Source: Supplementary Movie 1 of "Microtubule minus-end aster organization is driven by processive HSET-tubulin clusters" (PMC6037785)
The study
The authors purify HSET and truncated versions of it, mix them with tubulin or microtubules in vitro, and ask how this minus-end-directed motor affects microtubule arrangement.

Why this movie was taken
It compares four constructs in a cell-free assay starting from 20 µM purified bovine brain tubulin, with ATP, GTP and taxol, at 37 °C. Magenta is tubulin (10% Alexa594-labeled); green is the EGFP-tagged HSET construct. Four labeled panels: top left, full-length EGFP-HSET; top right, delMotor (motor domain deleted); bottom left, delTail (N-terminal tail deleted); bottom right, DoubleTail (motor domain replaced by a second copy of the tail). All constructs are at 100 nM except delTail, 20 nM. Widefield fluorescence, 20x lens, one frame every 15 s; the printed clock (min:sec) runs from 00:00 to 20:00. Scale bar 100 µm.

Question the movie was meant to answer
How, if at all, do tubulin and each HSET construct become arranged over time, and does this differ between the four constructs?

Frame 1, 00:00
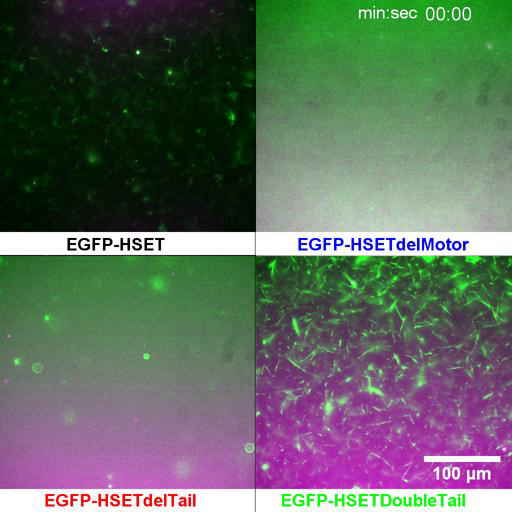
HSET is a dimer with a microtubule-binding tail at one end of its stalk and a pair of ATP-driven motor domains at the other. In other work, kinesin-14s hold one microtubule with the tail while the motor steps toward the minus end of another, so they crosslink and slide filaments and can gather minus ends into poles. Here GTP, taxol and warmth drive tubulin to polymerize, so filaments and motor organize together. The truncations separate the functions: delTail should walk but crosslink poorly, delMotor should bind without stepping, and DoubleTail should crosslink without pulling.

At clock zero, the constructs already differ. DoubleTail has joined polymer into many short, straight, randomly oriented rods, roughly 10–20 µm long and rich in EGFP, probably microtubule bundles; much tubulin remains diffuse around them. Full-length HSET marks sparser, fainter wisps and small clusters, probably young microtubules or small bundles, with no clear poles yet. DelMotor and delTail remain diffuse with tubulin, apart from a few round spots and rings in delTail that look like out-of-focus particles. Individual microtubules could still be present there, unresolved in the haze. Assembly evidently began before recording, and uneven background prevents comparing amounts between panels.

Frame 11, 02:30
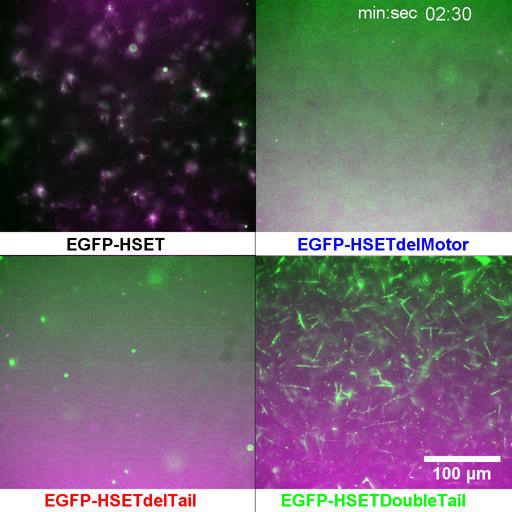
Full-length HSET is gathering microtubules into young asters. Its wisps shift from frame to frame from the outset and thicken around small clusters; by about 01:15 to 02:00 separate clusters roughly 15–25 µm across stand out, with fine arms around compact centres where HSET and tubulin overlap, while the spaces between lose their wisps. Tubulin rises most in these clusters, so polymer is probably growing as it is collected, but the spaces brighten too, so part of the rise is haze. The likely mechanism is teams of HSET pulling minus ends together; in other work single HSET dimers mostly diffuse, and clustering through tail-bound soluble tubulin makes them move steadily (PMC13265731). Polarity is not visible here, and shared nucleation sites could contribute.

DoubleTail takes a different course. Its rods drift together by about 1.5 µm per frame until roughly 01:15, some turning and lining up into longer beaded strands, then the whole field locks in place. Probably passive crosslinks set it as a gel, though settling flow may simply have ended. No radial foci form, which argues that crosslinking alone is not enough. DelMotor and delTail stay diffuse; delTail's round particles are not asters, and its lower concentration limits comparison.

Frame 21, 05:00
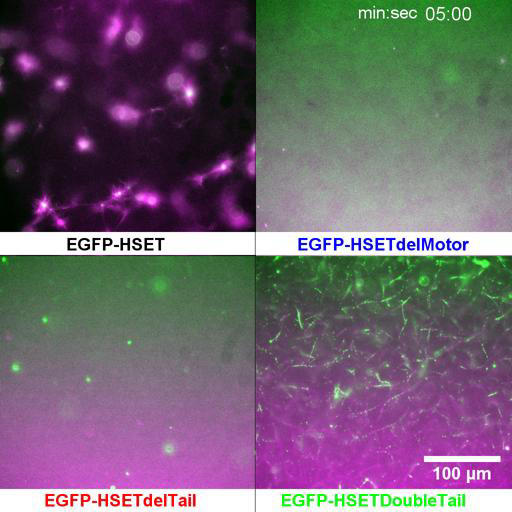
Full-length HSET now coarsens its young asters into fewer, larger ones, as expected if motors bridging neighbouring asters pull their arms, and then their poles, together. Merging is fastest before about 03:45: several small clusters near the centre fuse into one roughly 35 µm mass, while others join a chain of foci along the lower side. Fine bundles still span tens of micrometres between some of these foci, plausible tracks for continued pulling. Afterwards the layout changes less, and the foci mainly brighten and compact.

Tubulin signal increasingly outweighs EGFP in the asters because tubulin climbs faster, not because HSET is lost: EGFP in the brightest foci also rises. Polymer is probably still growing, although the spaces between asters brighten as well. Blurred masses are likely asters out of focus; the round discs near the top and right asters are particles, since each began as a compact bright spot.

DoubleTail rods hold their positions and orientations, as expected of a crosslinked field without motors. Their EGFP contrast drops by about a fifth while EGFP averaged over the field falls only about 3%, so EGFP is probably spreading onto other polymer, or rods are leaving focus, more than bleaching. Faint tubulin strands begin to show between them. DelMotor and delTail remain without visible arrays.

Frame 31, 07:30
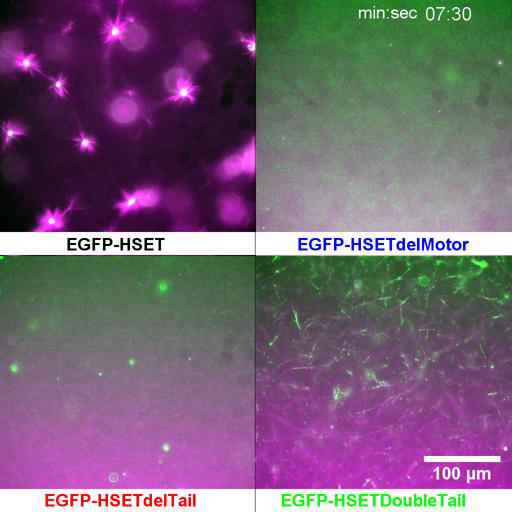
Full-length HSET is consolidating local groups of foci into discrete asters. Along the lower chain, between about 05:45 and 07:15, a satellite focus joins the left aster and neighbouring small clusters draw into a second one, probably because motors on shared bundles pull the poles together. These two asters stay about 105 µm apart, and their connecting bundle thins to a faint thread by 07:30, so coalescence may now be limited by weak bridges. The well-separated asters barely move.

Several earlier blurs resolve into stars with straight arms about 10–20 µm long. Most of this arrives abruptly at about 06:00, when many cores sharpen within one frame, so it is mainly a focus change and confirms that many blurs were already asters. The central fused mass instead spreads into a round disc, as an aster core lying away from the focal plane would. HSET and tubulin are both brightest in the cores while tubulin dominates the arms, as expected if HSET accumulates at clustered minus ends, though dense packing also brightens cores.

DoubleTail rods keep their layout as their EGFP contrast falls further and a tubulin mesh strengthens between them, probably polymer carrying little EGFP. DelMotor and delTail form no visible arrays.

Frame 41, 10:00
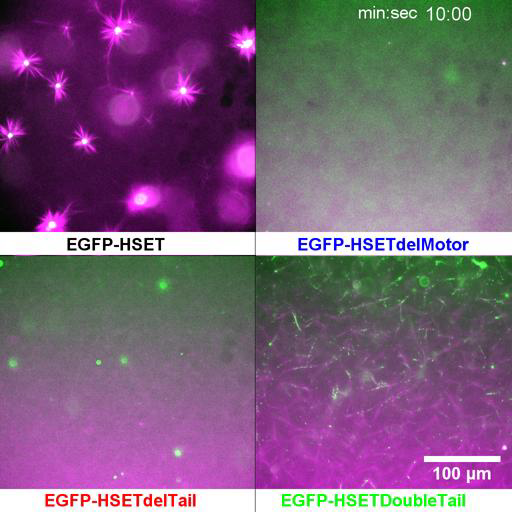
Full-length HSET is still drawing asters together, but only where they already touch. The right-hand aster of the lower chain advances steadily by about 12 µm toward and over its blurred neighbour. Motors crosslinking their interpenetrating arms could pull the poles together in three dimensions, though drift of a loosely held aster would look similar. The pair has not yet become one: two overlapping blurred bodies can still be distinguished at 10:00. The aster's core blurs in a single frame, at 10:00, just as other asters sharpen, so that blur is a focus step and does not show a completed fusion. The bright elongated mass at the field edge rounds up, consistent with contraction.

Isolated asters keep their spacing. Even the pair still joined by a bundle stays about 51 µm apart, so a visible bridge alone does not ensure pulling; too few motors or unsuitable polarity could explain this. Their arms look more distinct, perhaps from bundling or growth, though refocusing contributes.

DoubleTail rods stay in place while a fine, disordered tubulin mesh becomes clearer between them, suggesting more polymer than EGFP alone revealed. DelMotor and delTail still show no visible arrays.

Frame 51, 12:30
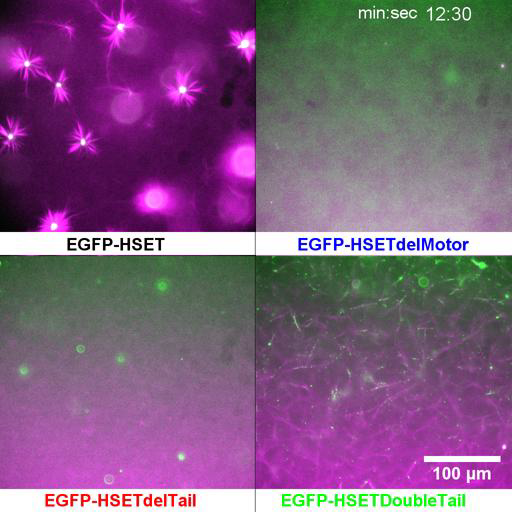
Full-length HSET is still bringing one aster over its neighbour on the lower side. The mass advances steadily by another 15 µm or so while the dimmer haze ahead of it shrinks, and its core spreads into a wider disc, which shows the pole also moving away from the focal plane. Sustained movement in one direction while other asters stay put fits motors sliding interpenetrating arms, but an unanchored aster carried by flow could do the same.

Most isolated asters have stalled, including the pair still joined by a bundle. The top aster shifts by only 5–6 µm, trailing a long curved bundle. Arms grow longer, and tubulin starts to move outward within them: around several cores it weakens within about 10 µm of the pole and strengthens 15–25 µm out. Probably the arms elongate at their far ends or their microtubules slide outward, while HSET stays concentrated in compact cores.

DoubleTail rods remain in place as tubulin between them resolves into longer, connected strands. This is consistent with passive crosslinking building a network without contracting it, although focus may contribute. DelMotor and delTail still form no visible arrays; only particles drift in delTail.

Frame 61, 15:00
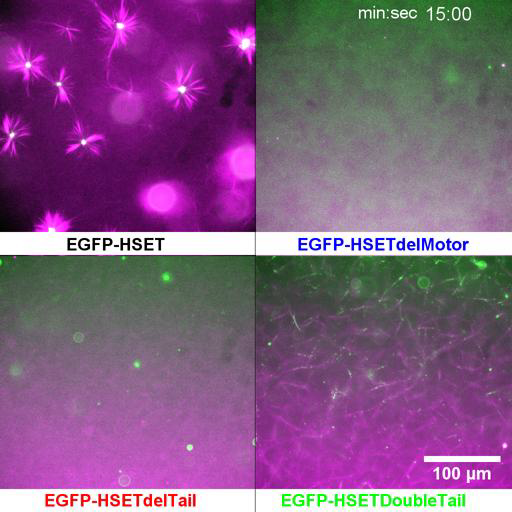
Full-length HSET has largely finished gathering poles and is now reshaping the arms of its asters. Most isolated cores stay within about 3 µm of their earlier positions, while their arms separate into fewer, thicker blades. The lower central aster becomes lopsided fans, and its arms lengthen by several micrometres. Tubulin continues to leave the zone next to the poles and to build up beyond about 20 µm, so the asters are opening around their centres as they extend. HSET probably zips neighbouring parallel microtubules together as polymer grows outward, although tilting or refocusing could also expose separate arms. HSET remains concentrated in the cores.

Movement persists in two places. The blurred mass creeps about 10 µm further in the same direction, more slowly than before, and its disc widens to about 37 µm, so it is still leaving the focal plane. The aster at the lower edge slips out across the field boundary, perhaps pulled by partners outside. The bridged pair closes by only about 2–3 µm.

DoubleTail retains its spread-out strand network without contraction. DelMotor and delTail still show no visible arrays, only drifting particles in delTail.

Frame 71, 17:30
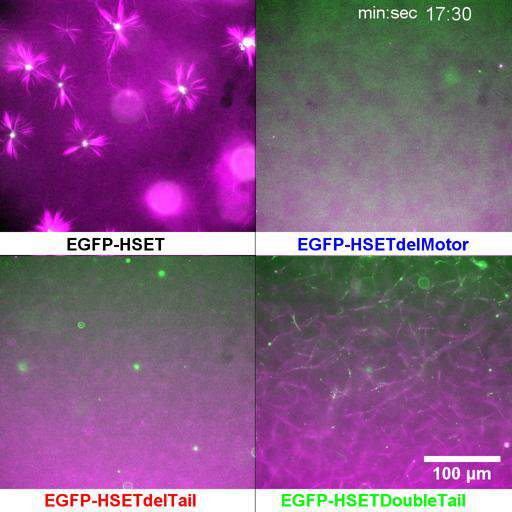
Full-length HSET has brought its asters close to a mechanical standstill, while their arms keep remodelling. Most isolated cores move only 1–4 µm, and the bridged pair stays about 48 µm apart, probably because too few arms now overlap productively for motors to pull asters together. The blurred mass advances only about 4–5 µm, less than half its previous shift, whether because fusion is slowing or because drift has eased.

Arms continue to gather into fewer blades: the lower central aster is dominated by a few long fans and a neighbouring aster is nearly bipolar. Tubulin beside the poles keeps falling while it rises beyond 20 µm, so some fans now look partly detached from their cores. Continued outward growth plus zippering by HSET could produce this, though tilt may contribute. At the right edge, an HSET-rich lobe that had been joined to the main core separates from it by about 17:00 to 17:30, so even a pole can lose part of itself, probably as diverging arms pull it away.

DoubleTail's network holds its layout. Its rods have lost far more EGFP contrast than the field as a whole, so bleaching alone is a poor explanation; EGFP may have spread over more polymer. DelMotor and delTail still form no visible arrays.

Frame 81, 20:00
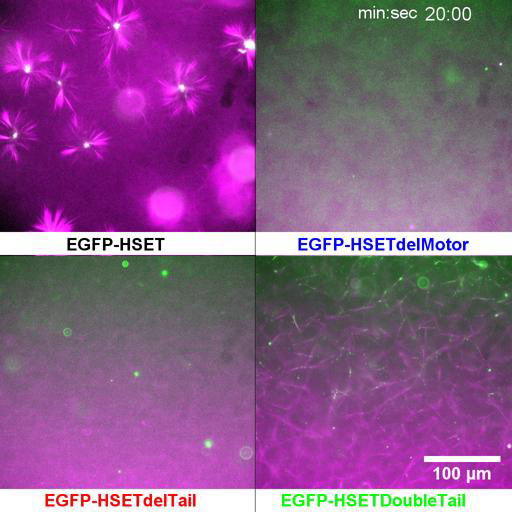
Full-length HSET ends with a field of separate, nearly stalled asters whose poles persist while their arms continue to adjust. Most isolated cores move only about 1–4 µm, in differing directions. A slender bundle from the small bipolar aster strengthens until it reaches a fan that belonged to the lower central one. That fan moves away from its own core, from about 27 to 34 µm, while keeping its distance of about 55 µm from the bipolar aster. The cores themselves separate by about 5 µm, so bridging does not join the poles, but microtubules seem to be passing from one aster to the other, probably because motors or crosslinks on the bundle hold them. The HSET lobe at the right edge stays apart from the core it left.

The blurred mass moves roughly 6–7 µm further but turns from its earlier course, which suits passive drift better than continued merging.

DoubleTail keeps its extended network without contracting. DelMotor and delTail form no visible arrays, though delTail's tubulin has gained a faint fixed mottling that could be unresolved polymer. Together, the constructs support joint roles for motor and tail in forming asters: tail crosslinking alone makes a static network. DelTail's lower concentration limits that comparison.

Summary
Full-length HSET combines a microtubule-binding tail with a minus-end-directed motor, so it can crosslink two microtubules and move one along the other. At 00:00 it marks sparse, shifting wisps, probably young microtubules or bundles. These gather into distinct clusters by about 01:15 to 02:00, and by 05:00 neighbouring clusters have fused into fewer, larger foci. A focus change at about 06:00 reveals many as asters, with HSET concentrated in the cores and tubulin dominating the arms. The likely cause is teams of motors drawing minus ends together, although polarity was not measured. After 10:00 most isolated cores barely move, while arms lengthen, gather into blades and shift their tubulin outward; only one large blurred mass keeps travelling, by merging or drift.

DoubleTail already holds short, EGFP-rich rods at 00:00. They drift together until about 01:15, then lock in place. From about 05:00 tubulin strands strengthen between them, forming a spread-out network that never contracts. DelMotor and delTail stay without visible arrays throughout, apart from particles and a faint late mottling.

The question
The arrangements clearly differ. Full-length HSET organizes tubulin into radial asters, DoubleTail into scattered rods and an extended static network, and delMotor and delTail into no visible array. The movie answers the descriptive question clearly but the mechanism only partly. It supports the idea that crosslinking by two tails suffices for bundling and that adding a motor gives pole formation. Companion movies add a condition: full-length HSET draws preformed, stabilized microtubules into thick bundles rather than asters without soluble tubulin, and makes asters when 20 µM is added. In other work, tail binding to soluble tubulin clusters HSET and promotes its motility (PMC13265731). This movie has no tubulin-free comparison, cannot show polarity or stepping, and used delTail at one-fifth the concentration. The diffuse samples may contain unresolved microtubules, assembly began before recording, and one field per construct gives no measure of variability.

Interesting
Aster arms extend after their cores stall, several reaching about 30 µm by 20:00 versus about 20 µm at 10:00. Over the same time tubulin within 10 µm of most poles falls to roughly a third to two-thirds, while tubulin around 25 µm rises in most asters. Growth at the far ends, or outward sliding, could explain this. I am confident of the redistribution but less so of its cause. A late pulse of differently labelled tubulin with confocal stacks would locate new polymer, and photobleached marks on arms would show sliding.

Neighbouring asters stay apart despite bundles between them: one bridged pair closes by only about 5 µm in ten minutes. Yet one fan leaves its core along a bridge, and an HSET lobe splits from another core. Bridges may exchange microtubules without pulling poles together. I am confident of the near-stall and the split, moderately of the transfer. Polarity-marked microtubules, added HSET and laser cutting of bridges would test it.

DoubleTail's rods lose roughly three-quarters of their EGFP contrast, but field-wide EGFP falls only about 14%. A limited tail pool spreading over growing polymer fits better than bleaching alone, though rods leaving focus could contribute; confidence is moderate. Comparing continuously illuminated fields with fields imaged only at the end, plus focus stacks, would separate these.

